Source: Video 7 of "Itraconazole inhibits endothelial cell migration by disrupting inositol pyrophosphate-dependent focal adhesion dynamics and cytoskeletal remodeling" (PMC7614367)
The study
The authors ask how the antifungal drug itraconazole acts on cell migration, focal adhesions and the actin cytoskeleton in cultured human endothelial cells (HUVECs) and mouse embryonic fibroblasts (MEFs), and whether IP6K1, the enzyme that makes the inositol pyrophosphate 5-InsP7, is involved.

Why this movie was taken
It is one of a set of four LifeAct movies comparing wild-type and IP6K1-knockout MEFs, each treated for 24 h with itraconazole (3 µM) or the solvent DMSO. This one is the knockout with DMSO, so no drug. Red is LifeAct-mScarlet, which labels actin filaments (F-actin) in living cells. Single panel, live confocal imaging on a glass-bottom dish. The methods state one picture per minute for 30 min; the file has more distinct frames than that implies, so the time per video frame is uncertain. No clock or scale bar is visible in the first and last frames.

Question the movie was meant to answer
In a cell lacking IP6K1 and not given the drug, do actin filaments change over the recording, and if so how much, how fast and where?

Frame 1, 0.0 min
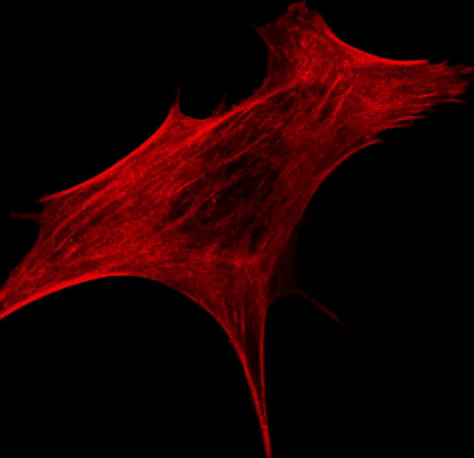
This mouse embryonic fibroblast is spread, anchored at several points and apparently under tension, held in shape by actin filaments, which LifeAct-mScarlet marks. In fibroblasts generally, Arp2/3 and formins build actin at the edge to push the membrane out, while myosin II pulls on bundled filaments (stress fibres) tied through focal adhesions to the glass. Migration needs both, plus adhesion turnover. This cell lacks IP6K1, so it should make less 5-InsP7, though related kinases may supply some. With solvent only, it gives the knockout's baseline: how far its actin remodels without itraconazole.

Stress fibres run mostly along the cell's long axis, and the strongest actin bundles line inward-curved edges between corners, the shape expected when contractile cables span fixed adhesions. Adhesions and myosin are unlabelled, so both are inferred. Actin is sparser in the central region, probably where the nucleus sits, with a few fibres crossing it. One broad end splits into actin-rich spikes, and the neighbouring lobe has an irregular, possibly ruffling margin. A long, tapered process and thin side fibres could be trailing attachments or extensions; one frame cannot separate protrusion from retraction, or show which end leads. Later frames must show whether the fibres persist, slide or disassemble.

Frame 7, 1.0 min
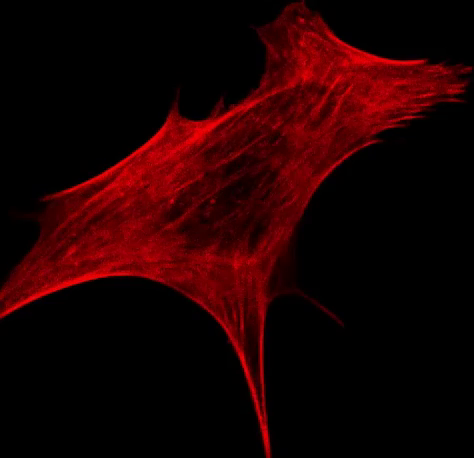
The knockout cell holds its contractile framework nearly fixed over this interval, while finer actin changes around it. The thick bundles along the inward-curved edges keep their curvature and end at nearly the same corners, so tension and adhesion are probably close to balanced. The long fibres crossing the actin-poor centre can be matched one to one. That is persistence of the bundles, not of their molecules: in stress fibres generally, actin subunits exchange while the bundle stays in place.

The clearest local gain is a short spike on the upper concave margin, beside the taller one, which is now more distinct and probably reflects bundled actin growing or gathering there. The thin fibre at the opposite end has faded, and the fibres at the base of the tapered process look sharper. A small focus shift could explain both, so neither is yet evidence of disassembly or assembly. The spiky end shows no clear advance.

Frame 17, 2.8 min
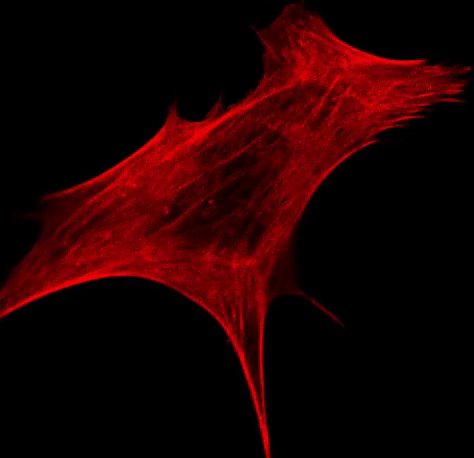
The knockout cell keeps its tension-bearing framework in place while it remodels small structures at the margin. On the upper concave edge, the taller spike shortens by roughly a third and its base stays put, while its shorter neighbour lengthens slightly. Opposite behaviour so close together argues for local control, probably tip growth losing to rearward pull or disassembly in one spike and winning in the other, though a spike lifting off the glass would also look shorter. The retraction appears as a single step with near-stillness on either side, probably one acquisition interval, so its speed is unresolved.

Inside, one actin-rich spot beside the actin-poor centre shifts toward the long lower edge while its neighbour barely moves. This is therefore not whole-cell drift; it could be actin on a moving vesicle, or one patch replacing another. Fine central fibres look different, but the focal plane may have shifted. The edge bundles, tapered process and spiky end hold position, so the cell shows no net migration.

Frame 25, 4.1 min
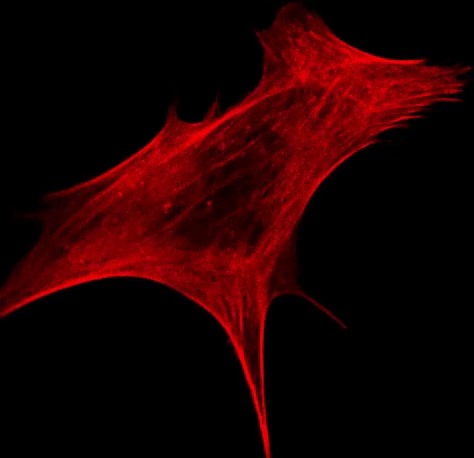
The knockout cell keeps its load-bearing scaffold in place while actin continues to turn over locally at its margin and inside. The spiky end and tapered process stay put and the edge bundles keep their curvature, so traction still looks balanced, with no net migration.

At the margin, small changes go in opposite directions. The thin spine at the side of the ruffling lobe shortens slightly and the lobe's crest becomes smoother, probably by local retraction, while the thin side fibre near the tapered process reaches slightly farther, by growth or by coming into focus. The taller upper spike stops shortening, so its earlier retraction was a brief episode; its neighbour narrows into one sharper spike, probably as its filaments gather.

Inside, the actin spot that had shifted resolves into a pair, then a compact cluster. The earlier "shift" may therefore have been different spots brightening in turn; actin on vesicles and short-lived patches both remain possible. Some fine central fibres blur, which a focus change could explain.

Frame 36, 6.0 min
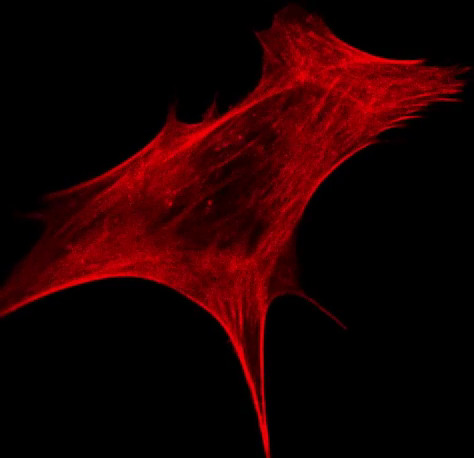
The knockout cell still holds its contractile scaffold in place while actin is redistributed within the body and along the soft margin. Edge bundles, spiky end and tapered process keep their positions, so there is still no net migration.

Beneath the upper edge bundle, a short row of actin spots becomes distinct beside the actin-poor centre, while a spot farther toward the opposite end is lost. The earlier cluster rearranges, yet its neighbour stays put. Such unequal behaviour fits short-lived actin patches or actin-coated vesicles moving in and out of the optical section; a slight focus change could add to it, since fibres near the spiky end also sharpen.

The ruffling lobe's crest broadens into a faint, angular sheet, probably a small Arp2/3-driven protrusion or a ruffle settling, which partly reverses its earlier smoothing. The shorter upper spike frays at its base. These changes arrive together in one step, probably one acquisition interval, so their rates are unresolved.

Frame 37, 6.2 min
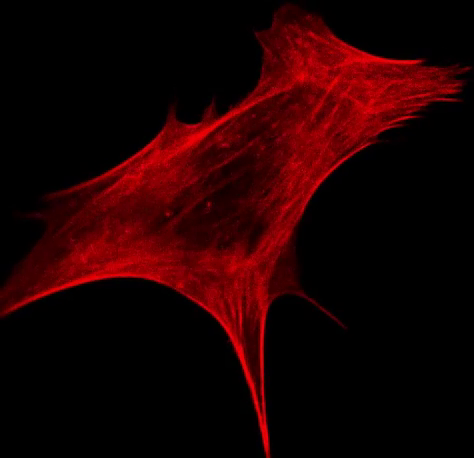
The knockout cell rearranges its small internal actin structures again in what is probably one acquisition step, while the load-bearing bundles keep their curvature and anchor corners. Beside the actin-poor centre, one actin spot now lies clearly closer to the long lower edge, while its neighbour moves only slightly. The row beneath the upper edge bundle loses its brightest member, and the rest merge into one elongated patch. Neighbouring spots behaving so differently rules out whole-cell drift and fits vesicles carrying actin or patches assembling and dissolving, though replacement could mimic movement.

At the upper margin, the frayed base of the shorter spike fills in and the scallop between the two spikes becomes rounder, as expected if membrane and cortical actin settle under tension between two attached points. Fibres near the spiky end and along the lower edge look sharper while some fine central ones fade; a slight focal shift could produce both, so this is not yet evidence of stress-fibre assembly. The main central fibre persists, and there is no net migration.

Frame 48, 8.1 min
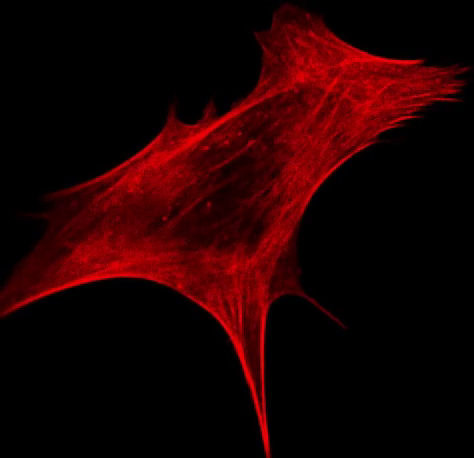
The knockout cell again keeps its contractile bundles and anchor corners fixed while its small actin structures are redistributed, in what is probably a single acquisition step. The mobile spot beside the actin-poor centre moves a little farther toward the long lower edge while its neighbour stays put. A second, smaller displacement in the same direction favours a real moving object, perhaps an actin-coated vesicle, over unrelated patches brightening in turn, though replacement is still possible.

Beneath the upper edge bundle, the elongated patch gives way to a row of separate spots, so its apparent merging was reversible. Patch turnover or vesicles passing through the optical section would both do this. A thin central fibre and the fibres near the spiky end sharpen together, which a focus shift explains as well as bundling.

At the margin, the shorter upper spike becomes ragged again and a tiny bump appears on the thin web above the side fibre, probably local actin-driven membrane activity. There is still no net migration.

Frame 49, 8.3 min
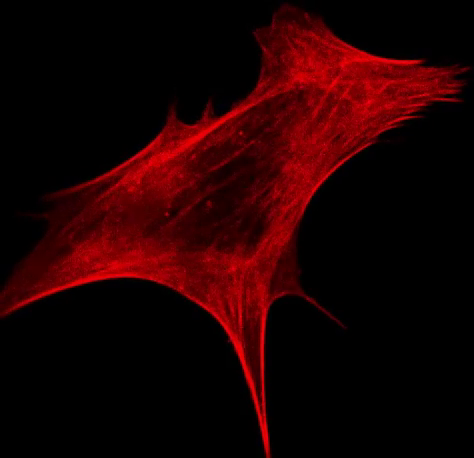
The knockout cell clears most of the actin spots beneath its upper edge bundle in what is probably one acquisition step, while its contractile scaffold stays in place. One spot in that row persists and another appears farther along, toward the spot-poor side. Because a neighbour survives and the long fibre beside them stays sharp, a focus change alone is an unlikely cause. Short-lived actin patches, or actin-coated vesicles leaving the optical section, fit better.

The mobile spot beside the actin-poor centre now steps back slightly, away from the long lower edge, while its companion stays put. This weakens my earlier suggestion of steady travel toward that edge; a loosely tethered object that jitters is as likely.

At the upper margin, the shorter spike narrows again into a clean point, so its fraying was reversible, probably as filaments regather. A tiny bump on the edge bundle near the tapered process, faintly present before, becomes a little clearer; it is too small to call a protrusion. There is still no net migration.

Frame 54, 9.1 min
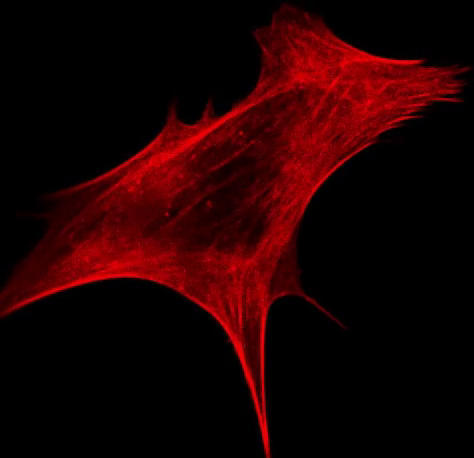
The knockout cell shows no visible actin change over this interval: the contractile bundles, both upper spikes, the ruffling lobe and the tapered process all hold their shape and position. Even the small actin spots that rearranged at the last step, including the one that had jittered beside the actin-poor centre, stay exactly where they were.

This stillness should not be read as a pause in actin turnover. The fine grain of the LifeAct signal is also nearly unchanged, so these are probably repeats of one acquisition rather than fresh samples of the cell. That supports the earlier suspicion that changes arriving in single steps were set by the sampling interval, and it means spot lifetimes and spike retraction speeds cannot be measured more finely than that interval. The next step will show whether the surviving spots persist.

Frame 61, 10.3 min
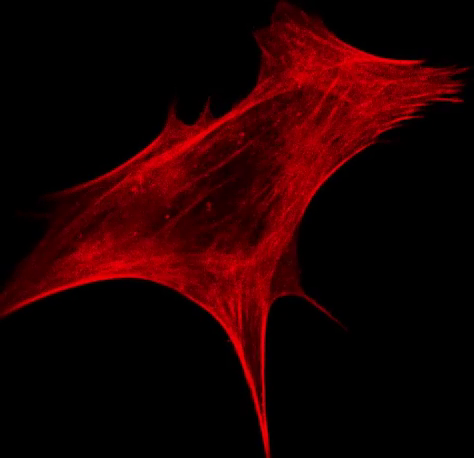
The knockout cell turns over small actin structures twice in about a minute, while its edge bundles and anchor corners hold still. Beneath the upper edge bundle, on the side away from the ruffling lobe, actin first forms small ring-like and curled figures, then resolves into a cluster of separate spots. Rings suggest actin coating the surface of vesicles, such as endosomes or macropinosomes, which favours vesicles over plain patches here; curled filaments remain possible without a membrane marker.

The surviving spot nearer the lobe gains a partner, and one of the two spots beside the actin-poor centre becomes a doublet while the other barely moves. A long fibre crossing that centre looks more continuous, by bundling or a slight focus change. The shorter upper spike thickens briefly, then thins, and the ruffling lobe's crest reaches slightly farther, probably a small protrusion.

The two steps lie about a minute apart, matching the stated sampling, so these structures change within roughly a minute. There is still no net migration.

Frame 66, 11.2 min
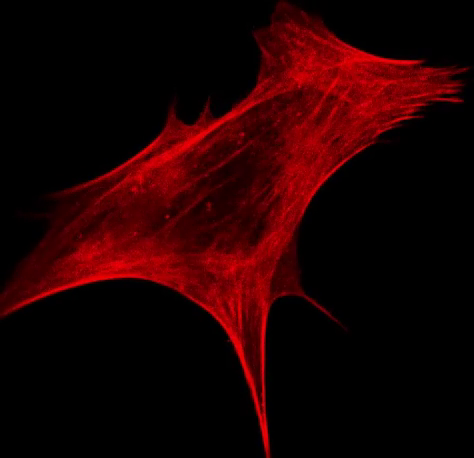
The knockout cell shows no resolvable actin change over this interval. Its edge bundles, both upper spikes, ruffling lobe and tapered process stay in place, and so do the structures that formed at the last step: the spot cluster beneath the upper edge bundle, and the doublet and its companion beside the actin-poor centre.

Because the fine grain of the LifeAct signal also repeats, this is probably one acquisition held for just under a minute, as in the earlier still stretch. It therefore says nothing about whether the clustered spots are stable, and actin subunits could be exchanging throughout without being sampled. The alternation of still stretches and single steps supports a sampling interval of about a minute, so the apparent bursts of remodelling should not be read as the cell's own rhythm. Whether the doublet and cluster outlast one interval can only be judged at the next step.

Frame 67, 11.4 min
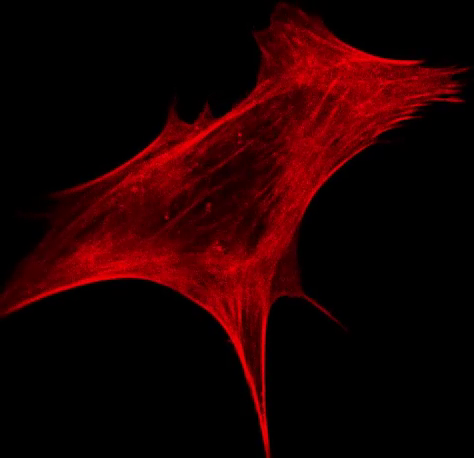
The knockout cell assembles or brings into view a new actin cluster while an older one thins out, and its contractile scaffold stays put. The new cluster sits at the border of the actin-poor centre, toward the base of the tapered process, where only faint signal lay before. Beneath the upper edge bundle, the cluster formed at the last remodelling step is reduced to about one clear spot. Loss and gain at separate sites fit short-lived actin patches or actin-coated vesicles crossing the optical section; no travel between the sites is visible.

Other structures survive: the doublet beside the centre, its companion and the pair nearer the lobe all persist, so they outlast one probable sampling interval. Actin spots in this cell therefore differ in lifetime.

At the upper margin, the shorter spike broadens at its base and regains a ragged shoulder, again probably reversible local membrane activity. The main central fibres remain, and there is still no net migration.

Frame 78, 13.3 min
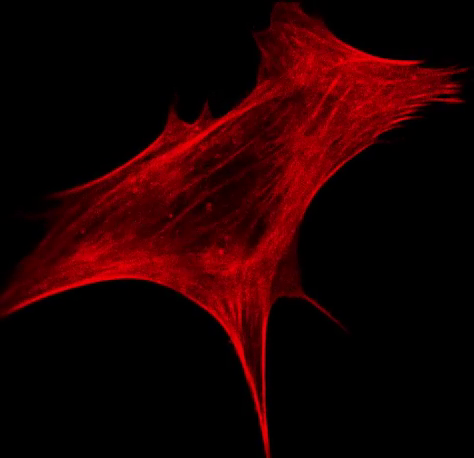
The knockout cell replaces much of its fine actin in a single step, probably one acquisition, while its contractile bundles and anchor corners hold.

The pair of actin spots nearer the lobe, which had outlasted the previous step, is gone, and fainter scattered spots lie beneath the upper edge bundle. The new cluster toward the tapered process collapses to one spot beside a small dark, round gap. That could be a vesicle with actin on part of its surface, but without a membrane marker this is a guess. A new spot appears near the opposite end, and the companion spot shifts slightly toward the actin-poor centre while the spot structure there stays put, again unlike whole-cell drift.

At the margin, the shorter spike sharpens and the scallop beside it deepens, so its ragged shoulder was reversible, as before. The lobe pushes its crest farther out, probably as a small ruffle or protrusion, until it meets the border of the field; its square outline may partly be this cut. Many fibres look crisper together, so a slight focus shift may contribute to these gains and losses. There is still no net migration.

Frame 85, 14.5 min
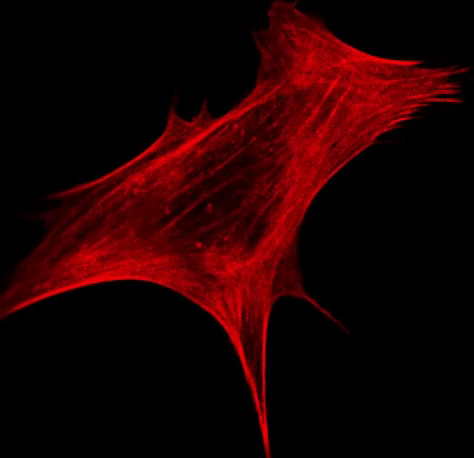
The knockout cell remodels its small actin structures in two steps about a minute apart, while its edge bundles, anchor corners and main central fibres hold. In the first step, the bright spot near the base of the tapered process vanishes, leaving a faint ring near the former dark gap. This modestly favours an actin-coated vesicle, though curled filaments could look the same. In the second, a bright spot and a smaller one appear along the lower border of the actin-poor centre, and others appear beneath the upper edge bundle toward the lobe. Reappearance without visible travel fits patch assembly or vesicles entering the optical section.

The companion spot moves away from the centre and then partly back, as a tethered object might. The structure within the centre can be traced back to the first frame and has moved only a few spot-widths since, so it is far more stable than most spots.

The lobe loses its shoulder toward the spiky end, and a fine spike remains where the shoulder stood, running out of the field. It is probably a retraction fibre left by the withdrawing edge, though a new filopodium would look the same. The taller upper spike, dim toward its tip since it shortened, faintly reaches farther out again, and the scallop beside it turns ragged. There is still no net migration.

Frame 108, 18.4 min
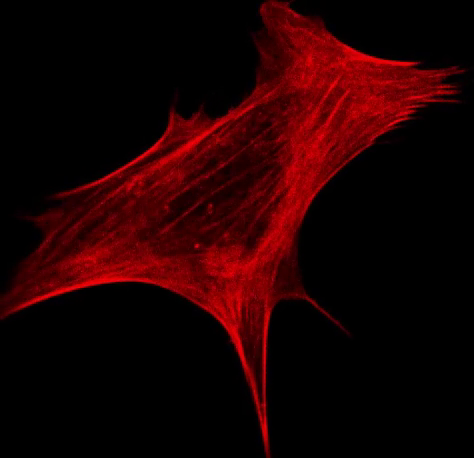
The knockout cell regains actin signal along its margin at the end opposite the spikes, and its edges are slowly reshaping while the inner fibres hold. The thin fibre there and the inward-curved edge below it were both present at the first frame and then dimmed; they now brighten in place, mostly in one step. Actin may be reloading into them, or this margin may be settling back into the optical section. The spiky end stayed sharp throughout, so a uniform focus change alone is unlikely, but tilt or local lifting from the glass is not excluded.

Since the start, the long upper edge has drawn in and the lower edge bundle has moved out, each by just over 1% of the visible cell length, too slowly to notice from step to step. The central fibres have moved far less, so this is not stage drift; tension or adhesion along the two edges is probably unequal.

On the upper margin, the shorter spike recedes toward a low, ragged web while the taller one persists. The lobe pushes its flank away from the spiky end, with its crest cut by the field border, and the fine spike on it persists.

Inside, the paired structure becomes an elongated ring with a dark middle, strengthening the case for actin around a vesicle. The bright spot on the centre's lower border jitters but survives nearly four minutes, unlike many beneath the upper bundle. There is no clear net migration.

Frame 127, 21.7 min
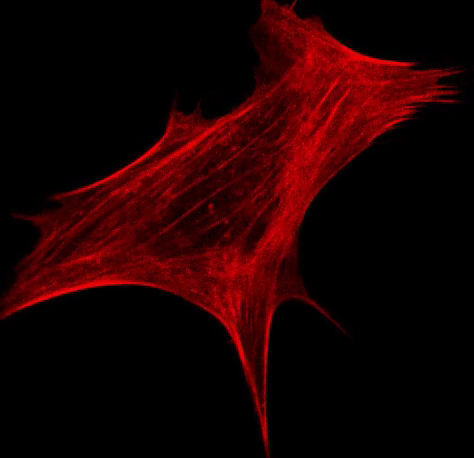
The knockout cell rebuilds fine actin at its margin, keeps reshaping its edges slowly, and loses one bright internal spot. At the end opposite the spikes, the thin fibre brightens along its length until it again reaches about as far as at the first frame. It is an old process regaining actin or returning to the optical section, rather than a newly grown spike. The shorter upper spike reappears as a faint thread from its ragged web, so the margin can rebuild protrusions. The fine spike on the lobe's crest persists, and a second small ruffle rises on the lobe's flank toward the spiky end.

The lower edge bundle bows out a little more between its ends while the upper edges and the spiky tips draw in. A drop in tension along the lower cable, or a shift of load between adhesions, would do this.

Inside, the ring in the actin-poor centre closes into a compact spot, then gains a short tail: an actin-coated vesicle changing shape or tilting would do this. The bright spot on the lower border disappears at the final step, after seven successive acquisitions, so it lasted about six to eight minutes. Diffuse actin near the tapered process thins while distant fibres sharpen, which suggests some focus shift, so neither stress-fibre assembly nor the spot's disassembly is certain. There is no clear net migration.

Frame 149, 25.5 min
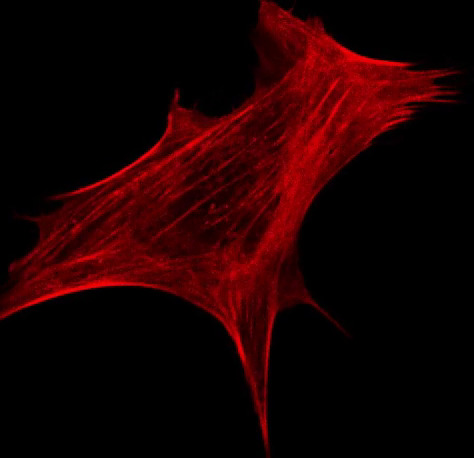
The knockout cell fills in some of its concave margins with thin actin sheets and refills its taller upper spike, larger edge changes than before. Between the tapered process and the side fibre, a bright inward-curved arc gives way to a faint web reaching past it, appearing late and mostly in one step. Protrusion of a thin lamella, probably Arp2/3-driven, would do this, as would loss of tension in the arc. On the upper margin, the shorter spike breaks into a ragged fringe and then a smooth sloping web. The taller spike brightens strongly along its outer part within about two minutes and regains roughly the height it had at the start. New actin probably assembles along its surviving faint tip.

At the end opposite the spikes, the thin fibre first brightens further and then dims, but keeps nearly the same reach; a small corner appears farther down that edge.

The slow reshaping continues: the edge bundle between lobe and spiky end draws inward and the spiky tips recede a little, so these attachments probably slide or give way gradually.

Inside, the long-lived spot stays put and gains small neighbours, consistent with vesicles or patches gathering. Central fibres sharpen as diffuse actin near the tapered process thins, so a focus shift remains likely and stress-fibre assembly unproven. There is no clear net migration.

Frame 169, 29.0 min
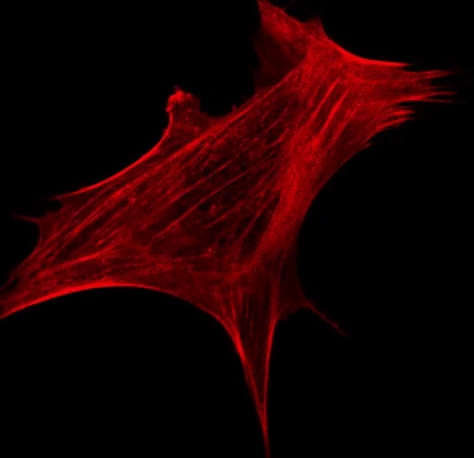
The knockout cell turns its taller upper spike into a broad, actin-rich lobe, the largest local shape change so far. The spike first widens into a blunt stub with a bright rim, then rounds up, and its crest becomes bright and knobbly, in successive steps over about two to three minutes. Most of the gain is sideways: the tip reaches only slightly beyond the height of the earlier spike, while the lobe fills in toward the neighbouring web. Its other flank stays continuous with the edge bundle. Branched, probably Arp2/3-driven actin assembly around or in place of the spike's parallel bundle would do this. The bright crest suggests a ruffle folding upward, although a small contractile bleb rebuilding its actin cortex is also possible.

Elsewhere, the web between the tapered process and the side fibre spreads farther, by about as much as in its first step, while the side fibre thins and becomes beaded, perhaps as its attachment weakens. The spiky tips and the edge beside them draw in further, so protrusion at one margin coincides with slow retraction at another. The small corner at the opposite end flattens.

The long-lived central spot stays put, while diffuse actin near the tapered process fades further, where a focus shift remains likely. So without IP6K1 or drug, this cell still remodels margin actin within minutes, but shows no clear net migration.

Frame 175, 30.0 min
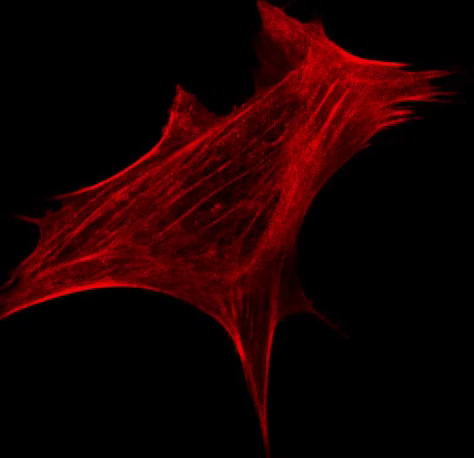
The knockout cell collapses its new actin-rich lobe back into a pointed, triangular web in one step, probably a single acquisition after nearly a minute without fresh sampling. The bright, knobbly crest is gone, the flanks slope straight to a tip that has not retreated, and the base is broader. Disassembly of a folded ruffle, with membrane tension redrawing the edge to a surviving attachment or spike core, would do this. A bleb retracting as its cortex contracts is also possible. The lobe was therefore transient, which weakens my idea that branched actin had replaced the spike's bundle.

Inside, the long-lived spot beside the central fibres persists, having been traceable since the first frame. The spot near the base of the tapered process fades, and a short actin streak toward the spiky end, already present, curls into a clearer arc, perhaps around a vesicle. The side fibre dims further.

Over half an hour, this untreated, IP6K1-lacking cell remodelled margin spikes and many internal spots within about a minute. Its thick bundles and main fibres persisted, but its outline crept: spiky tips and upper edges drew in, and the lower edge moved out, each by about 1 to 4% of the visible cell length. There was no clear net migration. One cell cannot show what IP6K1 loss contributes.

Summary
This untreated, IP6K1-lacking fibroblast remodels actin at two speeds. Its thick edge bundles and long central fibres persist throughout, probably as myosin-tensioned cables on adhesions, although neither myosin nor adhesions are labelled. Fine actin changes within one sampling interval: the file holds 30 distinct images, matching one per minute. The taller upper spike shortens by 2.8 min, faintly re-extends by 14.5 min, refills by about 25 min, broadens into an actin-rich lobe by 29 min and collapses to a pointed web by 30 min. Many internal spots come and go within minutes, but one in the actin-poor centre is traceable from first frame to last and looks like a ring near 18.4 min.

Underneath, the cell's outline creeps. The spiky end and the opposite upper corner both draw inward, the upper edges recede, the lower edge bundle moves outward and the ruffling lobe shifts away from the spikes. Central fibres barely move, which excludes simple drift. There is no clear net migration, though parts of the cell lie outside the field.

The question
Partly answered. Actin does change without IP6K1 or drug. The fastest and largest local changes are at the margin: the upper spikes, the lobe and the web beside the tapered process. Small internal spots change from one minute to the next. The slow edge movements reach about 1 to 4% of the visible cell length over the recording. Central fibres look more distinct late on, and fibres opposite the spikes dim and then recover, but focus, tilt or local lifting could explain this. No scale bar prevents absolute speeds.

In the set's single wild-type DMSO cell, roughly three to four times more margin area was exchanged per minute. That fits slower spreading and migration reported for IP6K1-knockout fibroblasts (PMC4913618), but one cell each, of different shape and brightness, cannot establish an IP6K1 effect. LifeAct level can itself damp actin remodelling (PMC6397297).

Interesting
First, the upper edges draw in while the lower edge moves out. Adhesions may slide or disassemble as load is redistributed. I am confident of the movement but unsure of the cause. Paxillin imaging with traction force microscopy, with and without myosin inhibition, would test it.

Second, one internal spot stays nearly still for the whole recording. Actin coats on new macropinosomes are transient in other cells (PMC8590015), so a lasting actin structure or a tethered vesicle fits better than a fresh one; confidence is low to moderate. Vesicle movement is slower in IP6K1-knockout fibroblasts (PMC5095903), so Rab5 or dextran labelling with fast z-stacks in wild-type and rescued cells would be informative.

Third, the upper spike changes between spike, web and lobe at one site. A lasting attachment or spike core may seed different actin networks there. I am confident of the shapes, less so of the mechanism. Imaging Arp2/3, fascin and a membrane marker every few seconds, with Arp2/3 inhibition, would distinguish ruffle from bleb.

